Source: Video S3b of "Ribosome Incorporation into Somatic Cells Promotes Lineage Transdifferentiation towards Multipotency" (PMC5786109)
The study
The authors add purified ribosomes to trypsinised human dermal fibroblasts (HDFs) and to mouse embryonic fibroblasts, and test whether this changes the cells' behaviour, gene expression and differentiation.

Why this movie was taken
It is one of a pair (S3a and S3b) cited for the behaviour of HDFs in the ribosome-treatment experiment. The caption gives only the video name, so it is not certain whether this one shows cells given ribosomes (from Lactobacillus acidophilus, according to the methods) or an untreated comparison. Trypsinised cells are plated in a human ES/iPS cell medium and imaged live in an IncuCyte ZOOM incubator microscope with a 10x objective. It is a single grey-scale transmitted-light panel with no fluorescent marker. The printed clock runs from day 0, 0:00 to day 2, 0:00; with 50 frames, that is about one frame per hour. The field is 0.80 x 0.64 mm; scale bar 200 µm.

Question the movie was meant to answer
How do the shape, movement and arrangement of the fibroblasts change, if at all, over the two days after plating?

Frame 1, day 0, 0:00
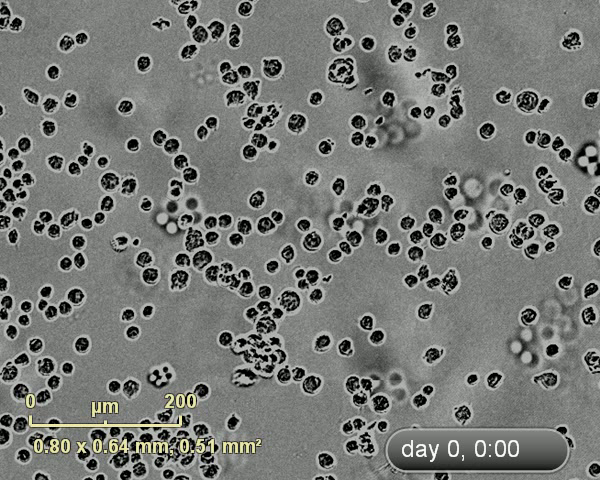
These are human dermal fibroblasts, the connective-tissue cells that lay down and pull on skin collagen, just after trypsin has cut the surface proteins that held them to their substrate. Without integrin anchorage, cortical actomyosin tension rounds each cell up. Normally, fibroblasts put back on a dish settle, bind serum or secreted matrix proteins through integrins, build focal adhesions and stress fibres, and within hours flatten into polarised, crawling spindles. The experiment asks whether ribosomes added to such freshly detached cells divert them from that course, for instance by favouring cell–cell clustering over spreading. Which condition this movie shows is not stated, so the cells' behaviour has to be read without assuming treatment.

At time zero the population is rounded and essentially unspread: most cells are compact, refractile spheres roughly 15–25 µm across, with no lamellae or long processes. A few have irregular or pointed edges, which could be blebs, early protrusions or damage. Most lie singly or in loose pairs and chains, but some already sit in tight groups, probably left from incomplete dissociation or chance settling, so later clusters need not all arise by active aggregation. Several blurred groups lie outside the focal plane and are probably still sinking. Small dark fragments among the cells are likely debris from harvesting.

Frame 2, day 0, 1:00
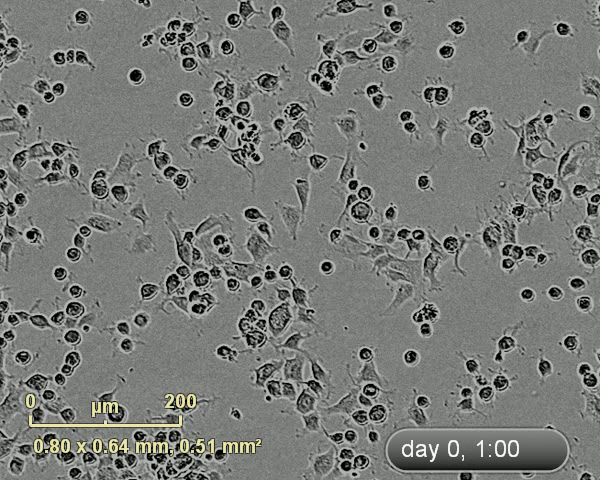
Within the first hour the fibroblasts have begun to re-anchor, and many are already spreading, so trypsin has left them able to adhere. Cells that were all compact spheres now include flat, low-contrast polygons and tapered spindles some 40–60 µm long, thinned enough to lose their bright halo. This speed suggests that surviving or recycled integrins are binding adsorbed matrix while Arp2/3-driven actin pushes out lamellae, probably without waiting for much new protein synthesis.

Spreading is asynchronous. Many cells are still round, but a good share of these bear fine radial spikes, probably filopodia probing and gripping the substrate before lamellae follow; a few remain smooth. The blurred groups are gone, consistent with their having settled.

Spread and round cells lie side by side in loose groups, but cells have shifted too far between hourly frames to tell active gathering from drift. So far this is ordinary fibroblast attachment and does not reveal the treatment.

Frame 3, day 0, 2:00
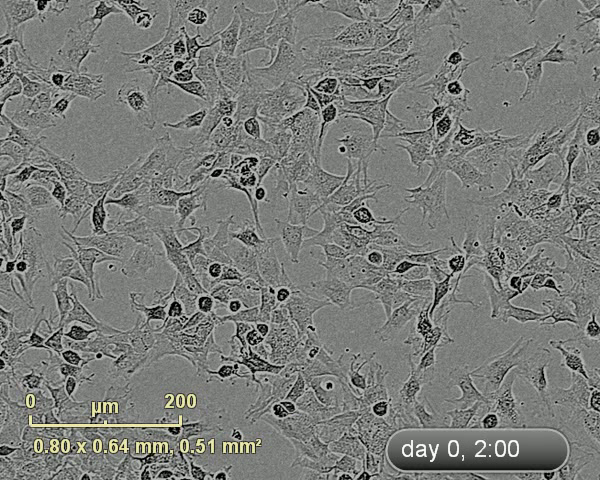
The fibroblasts are now spreading en masse: in one hour a mostly round population has become mostly flat, and neighbours meet as thin sheets that close much of the open substrate. Many cells are broad polygons with concave edges strung between pointed corners, a shape expected when actomyosin pulls inward between adhesions that hold, so many cells have probably moved from probing to load-bearing attachment. The fine spikes of the previous hour are far fewer, consistent with lamellae filling in between them.

Cells spread largely where they landed. Recognisable landmarks, such as a clump with a tailed cell and an isolated trio of spread cells, shift together by roughly 30 µm, which points to a displaced field rather than migration; the tail itself has lengthened. New contacts therefore arise mainly from growing footprints, not gathering. A minority stay round, some apparently on top of spread neighbours, and the granular clump persists, perhaps including damaged cells. Nothing yet suggests that clustering is replacing spreading.

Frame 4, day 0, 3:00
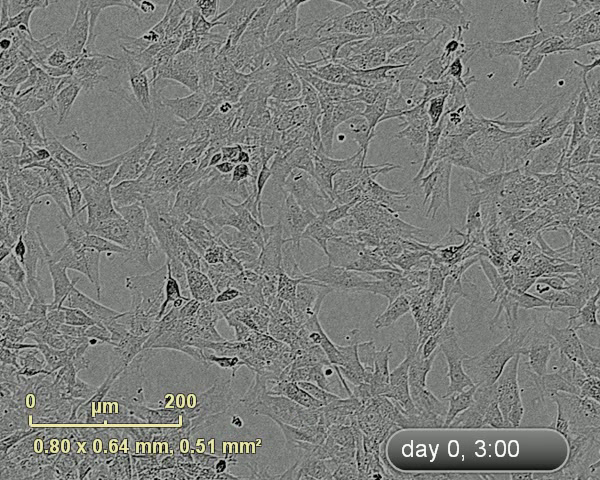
The fibroblasts are nearing the end of first spreading: most of the round cells that lingered at two hours have flattened, and the population now forms a nearly continuous sheet around open gaps. These latecomers were therefore mostly slow rather than unable to adhere; a few dark, thick-bodied cells remain, some now angular or spindle-shaped and probably wedged between or lying on flat neighbours.

The free margins have changed too. Several gaps are bordered by long, smooth, inward-curving edges, probably actomyosin bundles pulling between anchored corners, while thin lamellae extend into others. Some cells are lengthening, but no shared orientation is evident.

The clump has opened into several small cells with distinct outlines, weakening my suggestion that it contained damaged cells. Its tailed neighbour has thinned into a separate spindle. Gap outlines largely persist, so spreading in place still outweighs gathering, and clustering is not displacing attachment.

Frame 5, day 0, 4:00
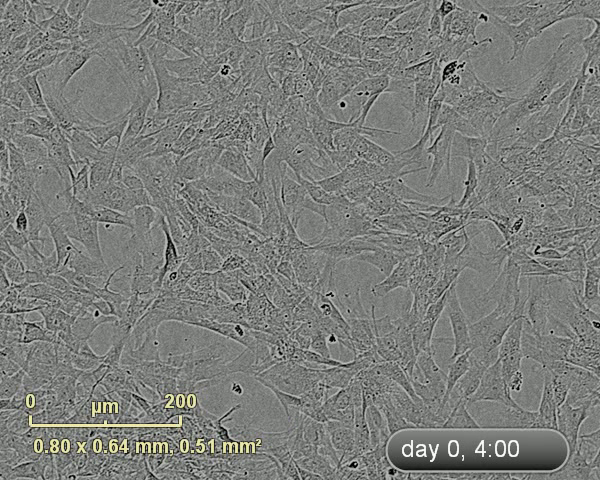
The fibroblasts are finishing their first spreading and starting to use the remaining space, as thin lamellae push into the gaps. The compact group of small dark cells that had just opened up has now flattened into the surrounding sheet, which supports late spreading over damage or lasting aggregation. A thick-bodied cell further off, beside a gap on the left, has drawn out into a slender spindle along that gap's edge. Landmarks again shift together by about 45 µm, so this is mostly field displacement rather than migration.

Relative to those landmarks, several gaps have narrowed and become rounder, and a broad, faint fan of cytoplasm now reaches into one. Rac- and Arp2/3-driven protrusion probably advances these margins, while actomyosin tension keeps the edges between adhesions smooth and concave. Elongated cells lie along some edges, perhaps guided by them, but the sheet has no common alignment. A few granular bodies stay unspread and may be dying cells or debris. Clustering is still not evident.

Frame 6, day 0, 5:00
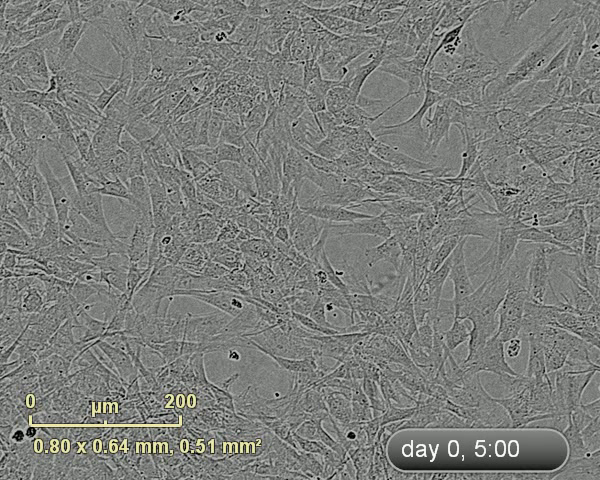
The fibroblasts have largely finished attaching and are now closing the remaining space by extending their own cytoplasm. After allowing for another shared displacement of about 40 µm, which is mostly the field moving, the dark slender spindle beside the left-hand gap is no longer recognisable. It has probably flattened onto the substrate, because a thin, low-contrast sheet now covers part of that gap. The broad gap below it has also narrowed as faint lamellae advance into it, probably by actin polymerisation at the leading edge.

Elsewhere, tension is more evident than advance. Between two upper gaps, a fibroblast has become star-shaped, with concave sides and a thin process roughly 70 µm long reaching across open substrate. Actomyosin contraction between a few firm adhesions would produce this, although retraction of a formerly broader lamella could also leave such a strand.

A few granular bodies remain unspread. Local bundles of elongated cells have no common direction, and compact clusters are not forming.

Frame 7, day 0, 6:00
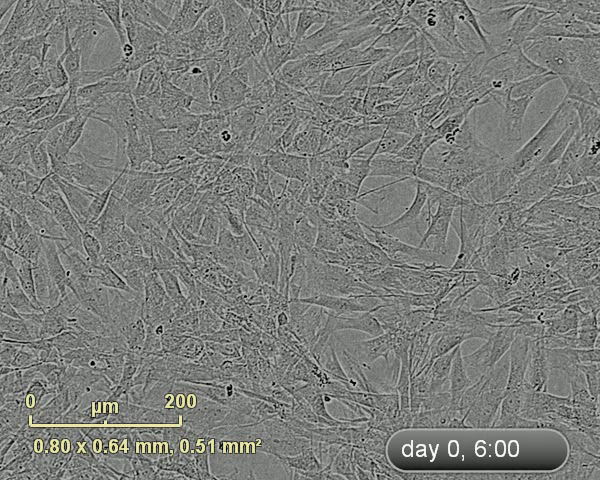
The fibroblasts keep closing gaps one at a time, while tension reshapes margins elsewhere. Landmarks have moved together by roughly 120 µm, far more than before; this is field displacement, not migration. Once it is allowed for, the left-hand gap has lost its sharp border and a faintly streaked sheet lies in its place, which supports the earlier reading of lamellae spreading thinly over it. The central gap has also shrunk.

The star-shaped fibroblast still holds its thin process, now about 80 µm long. The open space above the process is largely covered, but the space below it has widened as the concave margin there moved away. A neighbour's advance and actomyosin retraction would explain these opposite changes, so gap filling is not uniform.

Several granular bodies keep their places among their neighbours, so they are probably stuck to the sheet but not spreading. The fibroblasts still lack a common alignment and form no compact clusters.

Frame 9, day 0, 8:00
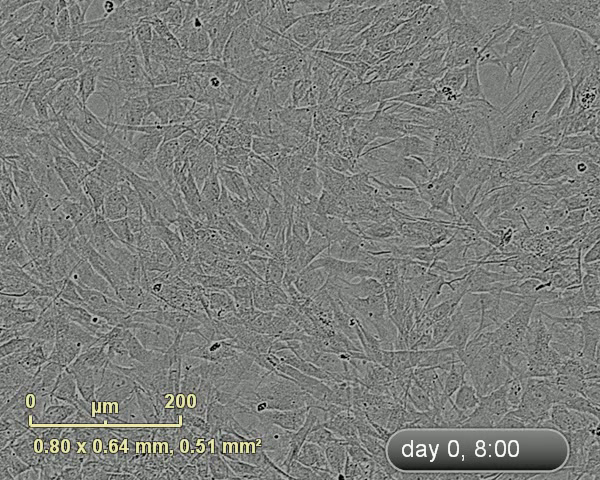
The fibroblasts are now completing a near-confluent monolayer, and gap closure has outpaced the local retraction seen earlier. After allowing for a shared displacement of about 60 µm, the gap beside the star-shaped fibroblast shrinks to a smooth oval in the first hour and to narrow slits by the second. Its long process is lost in that first hour, so it was a transient strand, and the widening I noted below it was only brief. A second gap on the left, nearer the top and separate from the one already covered, has also contracted to a small round opening.

The large upper-right gap closes more slowly. A narrow cell along its lower edge has apparently spread into a broad, thin sheet with parallel streaks, probably stress fibres forming as new adhesions take load. Other margins stay smooth and concave, consistent with actomyosin tension.

Some granular bodies have moved relative to one another by up to about 20 µm, suggesting that cells shift beneath them. Compact clusters still do not form.

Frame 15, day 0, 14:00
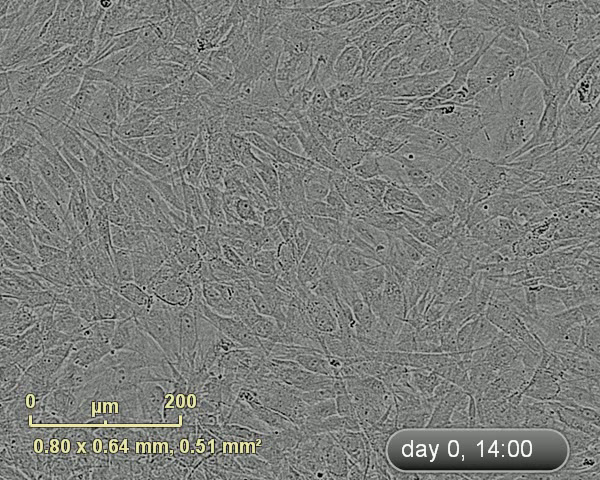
The fibroblasts have closed their last open substrate and moved from filling space to rearranging within a confluent sheet. The open part of the large upper-right gap is covered by about 10:00, leaving a thin, faintly streaked area that is still bordered by a curved, thickened margin; spread cytoplasm held under tension at its edge would look like this. A central opening about 50 µm wide closes last: it is still clear at 12:00 and covered by 14:00.

Migration is now clearer: relative to another granular body, one in the upper left travels roughly 45 µm over six hours, probably carried by crawling cells. Elongated cells on the left now form a broader parallel band, as crowded fibroblasts often do when contacts limit sideways protrusion, but other regions keep different orientations.

Beaded dark arcs, some 30–50 µm across, now outline several cell bodies and keep the same places from about 11:00. They could be vesicles inside cells or debris swept to cell borders. One compact granular body on the right has loosened into scattered grains, consistent with a dead cell breaking up; engulfment by neighbours is possible but unproven. Compact multicellular clusters remain absent.

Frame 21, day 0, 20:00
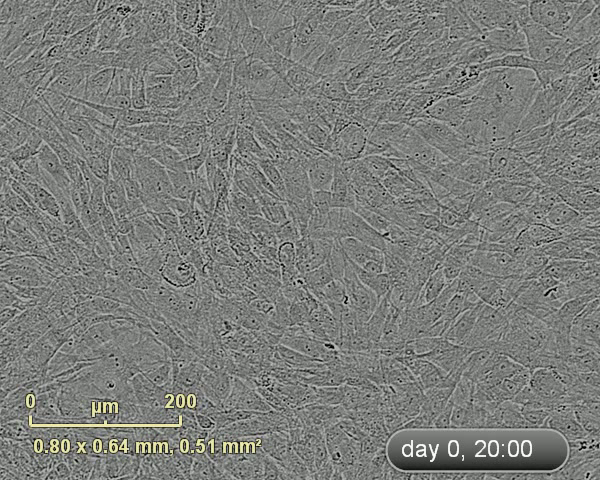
The fibroblast sheet is now confluent and stable in form, but the cells within it keep shifting against one another. A granular body near the upper-left edge shifts about 45 µm relative to one beside it, and spindles there now lie across the parallel band, so alignment stays local and revisable.

Traction also seems to rework the debris. Two granular bodies beside the upper-right pocket separate from about 30 to 65 µm, and the lower one is strung into a trail in the last hours, as cells pulling on or sliding past it would do. The beaded outlines stay where they were, and one arc at lower left nearly closes around a small knot of beads. This suggests that they belong to particular cells, which have themselves hardly moved, but does not settle whether the beads are internal.

Around the upper-right pocket, a cell thickens along the upper margin into an arched bundle, probably actomyosin-rich, while the interior stays thin. By the end a similar arc borders a flat area at lower left, either a very spread cell or a slightly reopened space. No compact clusters form.

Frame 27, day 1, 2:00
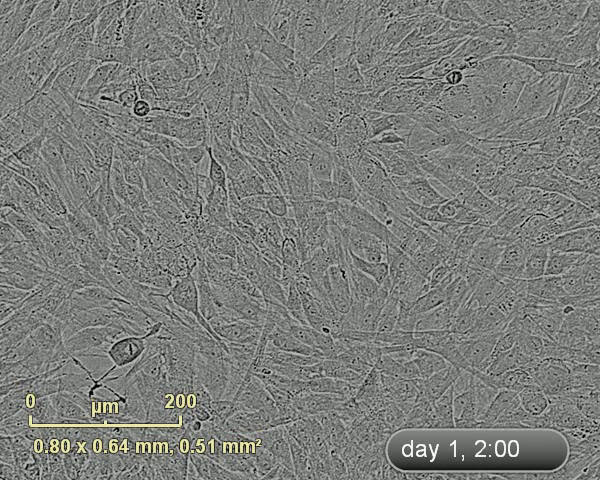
The fibroblasts, confluent but evidently still cycling, are now entering mitosis, the first convincing divisions since they formed a sheet. In the last hour at least three flat cells have pulled up into thick, sharply bounded bodies, each with a dark internal bar that is probably the metaphase plate of condensed chromosomes. At mitotic entry Cdk1 normally dismantles most focal adhesions (PMC9106588) while RhoA-driven cortical actomyosin rounds the cell. Here the lower-left cell keeps thin, branching arms spanning over 100 µm, likely retraction fibres marking its former footprint. It rises from the flat area there, which favours a very spread cell over reopened space. Death can also round cells, so daughters must confirm division.

Several thickened spindle or triangular cells also stand out; they may be starting to round. Such a group about 26 hours after plating, with none before it, could reflect partial synchrony from replating, but does not reveal the treatment.

Before this, change was slow: two granular bodies near the centre shift by roughly 25 µm relative to each other, mostly by 22:00. The knot of beads inside the lower-left outline scatters at 22:00, but the beaded arc itself keeps its place around a nucleus-like area, so it does seem tied to one cell.

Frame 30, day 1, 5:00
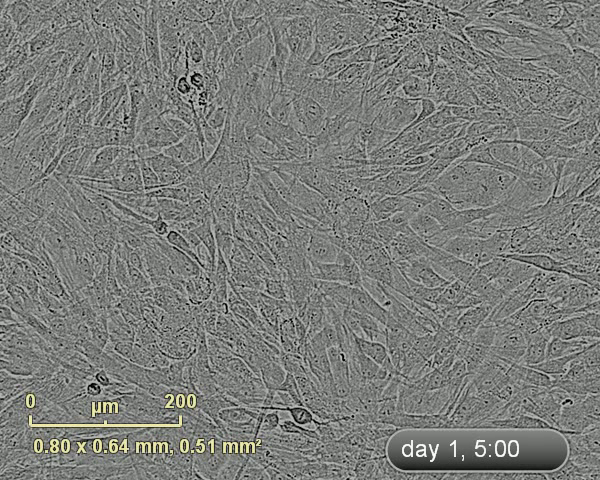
The fibroblasts are now dividing within the confluent sheet, one after another. By 5:00 at least two, probably three, close pairs of matched small cells are present, and their sizes suggest sister daughters. Two pairs are still rounded. The third lies end to end and already tapers into long processes, as expected after cytokinesis when integrin adhesions re-form and Rac-driven spreading resumes. None of the three sites held a rounded cell an hour earlier, so rounding and cleavage can both fit within an hour.

The three earlier rounded cells have lost their rounded form and retraction fibres by 3:00, leaving flat sheet and no obvious corpses. This favours completed mitosis over death, although hourly frames do not let me trace their daughters. New rounded cells, several with a dark bar, appear at 3:00 and 4:00, and another stands near the lower margin at 5:00. Each mitosis is therefore brief but new ones keep coming, a loose wave rather than a tight burst.

The sheet stays closed: neighbours and re-spreading daughters probably cover each vacated footprint. Landmarks shift together by about 110 µm, mostly between 4:00 and 5:00, so this is field displacement. No compact clusters form.

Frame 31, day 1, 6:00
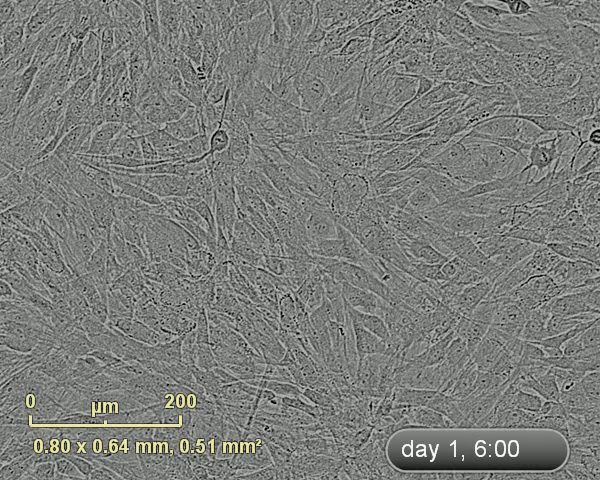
Division continues as a rapid turnover: fibroblasts leave mitosis and re-spread while others round up. After allowing for about 30 µm of shared displacement, both rounded pairs and the end-to-end pair have lost their compact forms, leaving flat or slender cells and no obvious corpses. This supports my reading of them as daughters, although individual identities are lost; integrin re-adhesion and Rac-driven spreading would explain such a return within an hour.

Several new candidates for mitosis appear at once. A cell at the upper margin and another at the right edge are rounded and each holds a clear dark bar, probably a metaphase plate. Beside the latter, a spiky cell also holds a short dark bar although it is only partly pulled in, so its chromosomes may be aligning before rounding is complete. One cell on the left has a swollen, sharply bounded body about 25 µm across that keeps long processes to both sides, one apparently running well over 100 µm beside its neighbours. Rounding cortical actomyosin probably gathered its cytoplasm while adhesions held the tips; its internal dark spots do not establish a metaphase plate. The sheet remains closed, without compact clusters.

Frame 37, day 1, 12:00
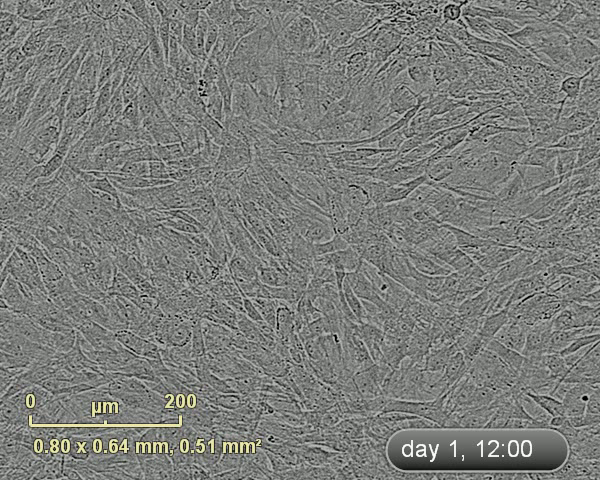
The fibroblasts keep dividing, but the sheet around them is rearranging less. Mitoses come and go singly or in twos. At 8:00 two rounded cells with dark bars, probably metaphase plates, hang on thin retraction fibres; at 9:00 and 10:00 matched round pairs mark likely newly separated daughters, each with one more rounded cell elsewhere in the field. The 10:00 pair had no rounded precursor an hour earlier and is gone by 11:00, so rounding, cytokinesis and early re-spreading can each fit between frames. A rounded cell on thin fibres stands near the lower margin at 11:00, and two stand at upper right by 12:00, one of them just brought into view by the field's shift.

Central granular bodies keep their spacing to within about 10 µm for six hours, unlike the 45 µm shifts earlier, so crowding and firm adhesion probably limit crawling. Local change continues: the central beaded outline lengthens into an oval with gaps, but stays in place.

The slender bundle at left outlasts the swollen cell of 6:00, so much of the long process I gave that cell probably belonged to neighbours; its division is unconfirmed. No compact clusters form.

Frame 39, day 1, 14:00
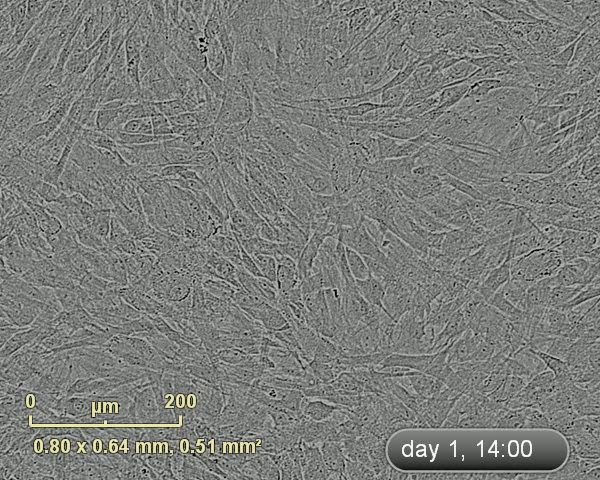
The fibroblasts are holding a stable confluent sheet while mitosis pauses locally. The rounded cell near the upper-right edge has gone by 13:00, leaving flat sheet and no obvious corpse, consistent with rapid division and re-spreading, though no daughter pair was caught. The other was carried to the field edge by the shared displacement, about 55 µm over the interval, so its fate is unknown. No new rounded cell is clear by 14:00, but so short a lull does not show cell-cycle exit.

Granular bodies keep their spacing to within a few micrometres, supporting restricted crawling. Smaller movements continue: a narrow straight process about 50 µm long appears on the left during the last hour, either newly extended or a trailing tail. Nearby, spindles cross almost at right angles in every frame, suggesting that fibroblasts overlap rather than forming a strict monolayer.

The right-hand beaded outline has become a clearer oval. The central one looks fainter and more broken but has not moved, and the whole image is softer at 14:00, so focus may explain it. No compact clusters form.

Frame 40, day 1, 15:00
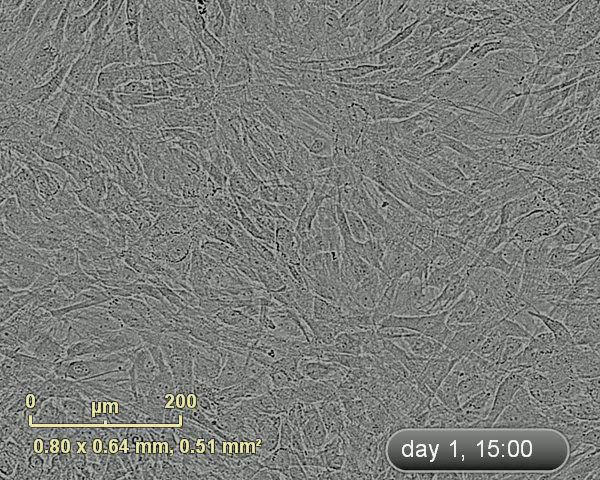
The fibroblasts are holding their confluent sheet, with small local remodelling of edges rather than any change of state. Once a shared displacement of about 50 µm is allowed for, the granular bodies keep their spacing and the crossed spindles stay crossed, so restricted crawling persists. The narrow straight process seen an hour ago keeps its tip to within about 5 µm, which argues against a tail in rapid retraction; focal adhesions probably anchor it.

Just below it, a scalloped cell margin now appears as a smoother, slanting edge, perhaps because actomyosin tension straightened it or a neighbour slid past. Nearby, beads trace a more complete oval about 30–35 µm across, and another beaded arc encloses a flat area with dark nucleolus-like spots. That arrangement favours vesicles around a nucleus over debris at cell borders, but focus could also sharpen it.

No convincing rounded mitotic cell appears, extending the lull without proving contact-inhibited arrest. Compact clusters remain absent.

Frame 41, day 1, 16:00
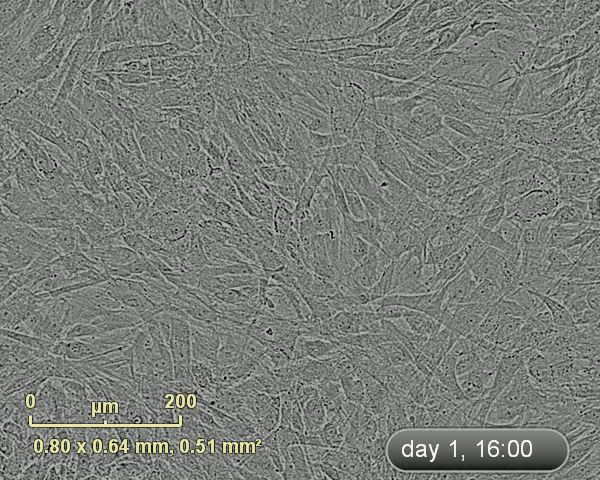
The fibroblasts keep their confluent sheet, but a few cells are changing thickness or adhesion within it. After allowing for about 27 µm of shared displacement, several granular bodies hold their spacing, and the narrow process on the left still keeps its tip, supporting firm anchorage and restricted crawling.

The clearest change is on the upper right, where a cell previously shown only by faint edges now has a blunt, sharply bounded body about 50 µm long, beside a newly rounded lobe. Actomyosin contraction with partial loss of adhesion could draw it up, as in early mitosis; a blunt re-spreading daughter is also possible. No dark bar is visible and no rounded precursor was seen, so division is unproven.

Beads near the right edge now trace a clearer oval around a flat area, and the central beads again form an open ring at the site they have held for more than a day. Beads that keep one place around a flat, nucleus-like area probably belong to a single cell, and their apparent break-up two hours ago was at least partly focus. No compact clusters form.

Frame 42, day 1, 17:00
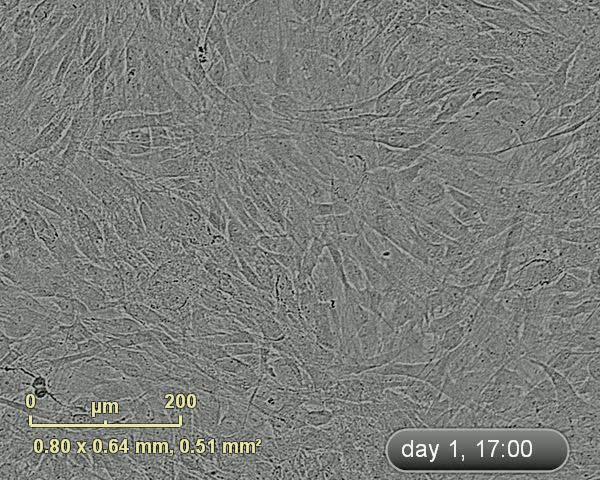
A fibroblast at lower left has probably just divided, ending the apparent lull in mitosis. Where the sheet was flat an hour ago, two touching round bodies, each about 15 µm across, now sit on thin, beaded strands spanning roughly 90 µm. Paired daughters late in cytokinesis, still tethered by retraction fibres, would look like this, and rounding and cleavage can both fit within an hour. A dying, fragmenting cell is possible, so re-spreading must confirm it.

At upper right, the blunt cell has lost its sharp outline and looks thinner and more tapered, while the neighbouring lobe has faded. It is flattening again, which weakens my suggestion of mitotic entry.

Granular bodies keep their spacing through a shared displacement of about 90 µm, so crawling stays restricted. Several beaded outlines fade or break up while the right-hand arc persists; vesicle redistribution or a focus shift could explain this. No compact clusters form.

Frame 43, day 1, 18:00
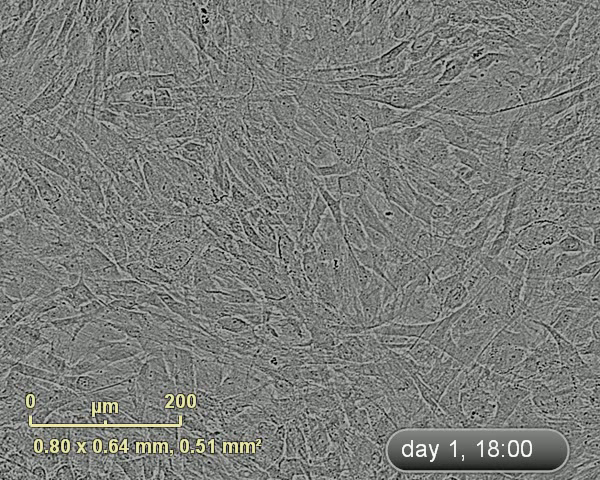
The lower-left pair has probably completed division and rejoined the sheet. After allowing for a shared displacement of about 53 µm, both round bodies and their beaded tethers are gone from their site, and flat sheet lies there with no obvious corpse or scattered fragments. That favours late cytokinesis over death. Integrin re-adhesion and Rac-driven spreading within an hour would match earlier pairs, though I cannot identify the flattened daughters individually.

Elsewhere the fibroblasts hold position: granular bodies keep their spacing to within a few micrometres. A cell just above the division site keeps its sharp upper point and now shows a clearer triangular body, as expected if actomyosin pulls between firm adhesions.

Several beaded outlines that faded last hour return, including ovals roughly 60–70 µm long, so focus probably explains much of that fading. One encloses nucleolus-like spots but is far larger than a typical fibroblast nucleus, which suggests vesicles in the surrounding cytoplasm. No clear new mitosis or compact cluster appears.

